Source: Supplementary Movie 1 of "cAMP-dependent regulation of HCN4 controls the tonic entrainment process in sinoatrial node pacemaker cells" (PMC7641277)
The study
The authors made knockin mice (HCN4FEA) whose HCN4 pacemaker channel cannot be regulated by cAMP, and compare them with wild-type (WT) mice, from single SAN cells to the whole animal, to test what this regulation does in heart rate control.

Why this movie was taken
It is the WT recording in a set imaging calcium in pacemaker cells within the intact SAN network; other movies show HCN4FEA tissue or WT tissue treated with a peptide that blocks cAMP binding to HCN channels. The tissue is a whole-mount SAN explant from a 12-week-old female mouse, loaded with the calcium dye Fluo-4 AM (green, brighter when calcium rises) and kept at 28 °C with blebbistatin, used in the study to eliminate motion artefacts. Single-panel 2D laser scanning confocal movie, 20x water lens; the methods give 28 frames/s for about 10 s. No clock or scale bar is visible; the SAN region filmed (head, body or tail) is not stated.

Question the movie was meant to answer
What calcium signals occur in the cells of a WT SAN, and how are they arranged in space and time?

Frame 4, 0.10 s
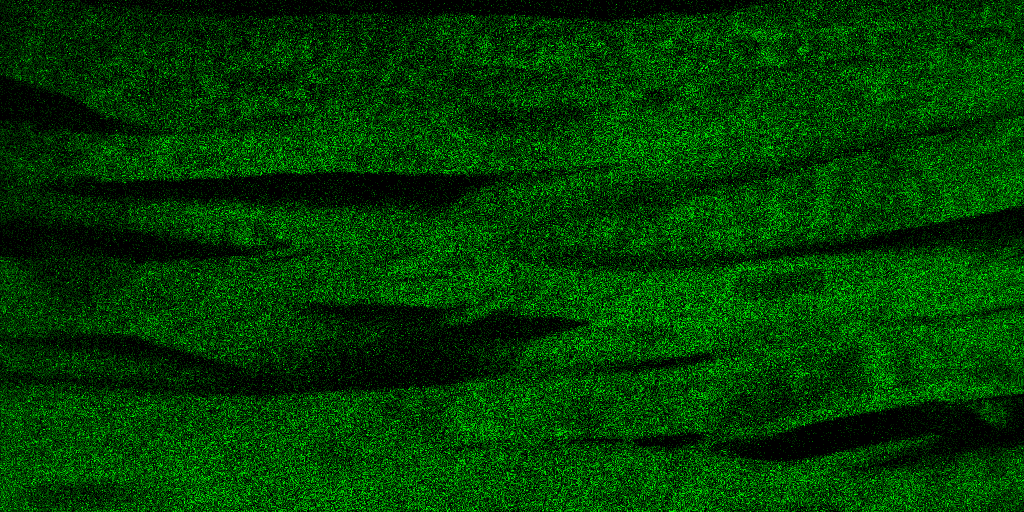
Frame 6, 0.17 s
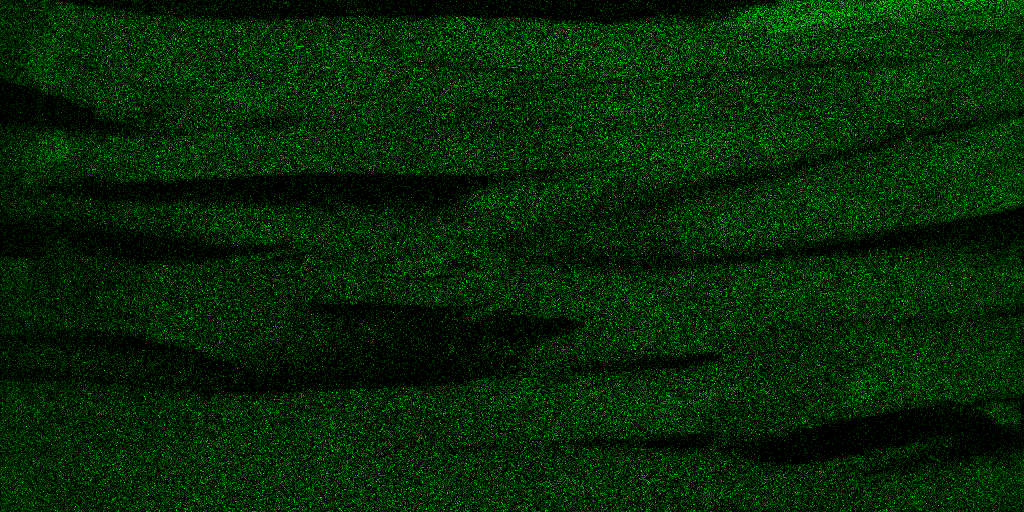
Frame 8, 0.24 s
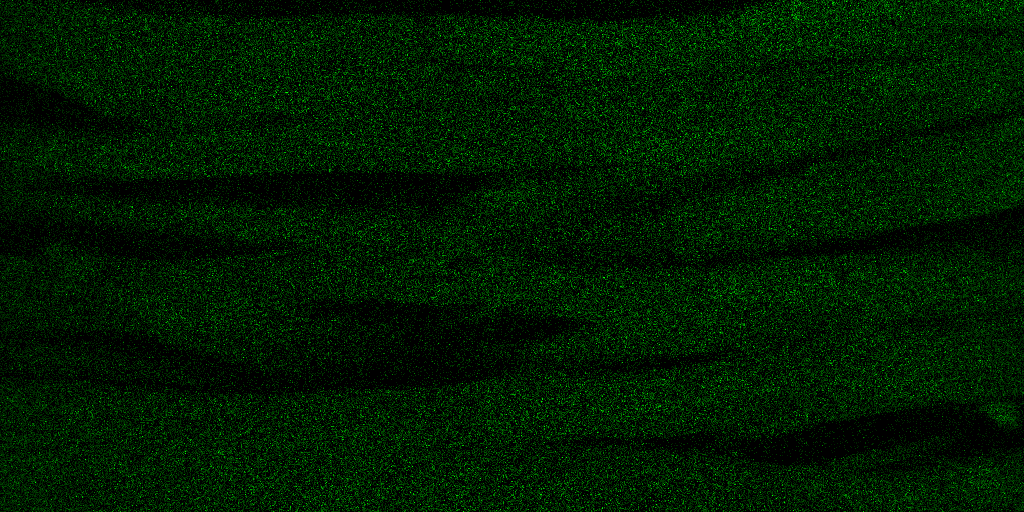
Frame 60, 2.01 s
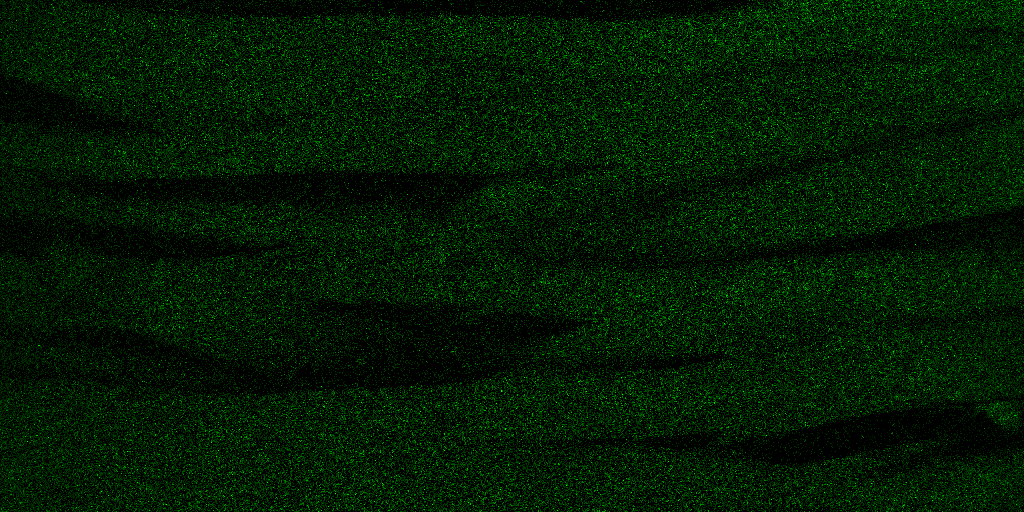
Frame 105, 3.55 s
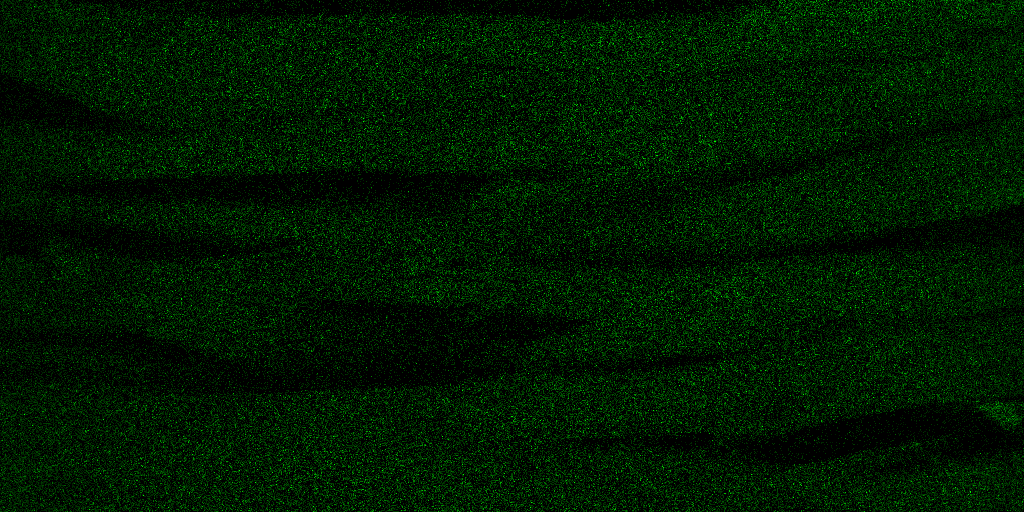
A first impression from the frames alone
Cells embedded in a synchronous strand rise several milliseconds late, beat after beat, with a delay that varies. Seen: at beat onset (0.10, 0.85, 3.14, 7.71, 10.00 s) sharply bounded dim patches sit among bright cells at the same scan level and fill in about a frame later. Some parts are still bright when the surroundings have faded (0.17, 8.26 s). A small patch between them keeps time with the strands on either side, and the earlier averaging gave a 5 to 8 ms lag for the cells beside it. Line scanning cannot easily make enclosed patches late. Inference: these cells may be weakly coupled, followers with a slow upstroke, or cells of another type entrained electrotonically. A delay that varies would suggest they are near the limit of reliable entrainment, a state that could turn into dropout if pacemaker current or coupling changed.

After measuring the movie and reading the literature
Late calcium patches look like cell interiors
In one strand of beating sinoatrial node tissue, two enclosed patches that light up about 10 ms late have edges that rise on time, so they look more like the insides of muscle cells than like whole cells firing late, although nothing in the movie marks the cell membranes.

What could not be tested comes first. The movie has no membrane or nuclear stain, no voltage and no depth series, so cell borders and the cause of the delay are inferred.

A heartbeat reaches this strand as a calcium flash, and at its start some enclosed patches stay dim. The first reader took them for cells that fire late. The patches are real. The beat is not locked to the frame rate, so 40 beats fold into one finely timed beat. The core of the main patch reaches half its rise at 14-15 ms; same-row tissue beside it does so at 5.9 ms.

Are they whole cells? Two large patches face an empty cleft, where no neighbour in the same plane should be able to supply an early border. Their cleft-facing edge is nevertheless on time, in 7 of 7 columns of patch A and 6 of 7 of patch B. A uniformly late block, blurred, would change over 3-7 rows; patch A changes over 26 rows above and 10 below. Its core also rises more slowly and decays later at equal amplitude. Part of patch B is ringed, slow and 16 x 7 um, like a nucleus. I therefore favour late interiors over late cells, at about 0.75.

Several measurements go the other way. The middle of patch A is a flat plateau, as a late cell would give. The lower gradient is only a little wider than blur. The tissue still moves: edges near the patches shift 1-3 px, in the direction that can make a cleft edge look early, and for patch B that matters. Early tissue above or below the section could mimic a rim.

The varying delay is not established. Scatter is 2.4-3.8 ms in four late cores and 1.2-5.6 ms in six on-time regions; injected scatter was recovered with r of 0.89 or more. Patch A is more variable than its same-row control, so a small excess is not excluded.

Across the frame, 20 of 25 late areas lie in tissue; five are moving cleft edges. Movie 2 has 12 of 13 similar areas, mostly nucleus-sized; the others gave no clean test. The paper shows this field in Fig. 6a without comment on timing.

The nearest known result is rim-before-core calcium in models of tubule-poor atrial cells, and sinoatrial cells have few tubules. What is left as new is small: the same order in two patches of one intact node strand.

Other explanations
1. Whole cells that follow late (the first reader's reading), about 0.13. For: sharp ends, cell-like length (35 um), flat plateau, slightly higher scatter in A. Against: on-time cleft-side rim, graded upper edge, on-time end bar, slower rise. Not excluded: an early rim from overlapping cells in depth would leave this open.
2. Nucleus plus nearby cytoplasm: likely for several elliptical areas and part of B. Not for A (35 x 8 um, no ring, full amplitude).
3. Another cell type late as a whole, about 0.04: amplitude and decay are myocyte-like. Whether this strand is nodal or atrial-like is unknown.
4. Motion, raster or sampling artefact making the late cores themselves, about 0.04. Same-row tissue is on time and the cores are far from moving edges; but motion does explain the 5 late cleft-edge areas, and sampling explains part of the scatter.
5. Lower amplitude only (stated refuting result): rejected for A, where amplitude is 49/51 and the rise is later and slower. B has lower amplitude (38/49), partly from its nucleus-like body.
Remaining about 0.04: mixed or other.

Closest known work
Nearest opened: PMC7164608, a model of an atrial myocyte: with few tubules, calcium near the membrane rises before the centre (U or V line scans). Same rim-before-core order; differs in being atrial theory.
PMC6187065 (opened): isolated atrial myocytes, Fluo-4 with a membrane stain; release is heterogeneous and earliest at axial tubules. Same uneven onset within a cell; there surface release lags the tubules.
PMC6277479 (opened): review; T-tubules absent or sparse in sinoatrial cells. Gives the likely reason; no timing in the passages read.
PMC6373492 (opened): rat ventricular nuclei show a delayed systolic rise. Matches the nucleus-like patches.
PMC5612473, PMC6121616 (abstracts only): diastolic releases under the membrane in isolated sinoatrial cells; a different event. PMC13037587 (abstract only): beat-timed ATP in node myocytes.
Left as new: only that a rim-before-core order of about 10 ms appears during the systolic transient in intact mouse node tissue, in two patches of one strand. Ten searches did not find this, which is a limited search.

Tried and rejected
Harmonic phase maps: mix slow nuclear decay with onset; replaced by folded half-rise maps. First jitter test: smooth template and a null without sampling error; replaced by a check, whose beat reference still comes from the lower strand. Depth-lag correlation as proof: biased upward by thresholding and smoothing; replaced by the blurred-box null and cleft-edge test. No-motion assumption based on drift alone: wrong within the beat, edges move up to 6 px. 440 um field width: rejected for the Fig. 6a bar. Movie 3 as replicate: unresolved strand-scale offsets.

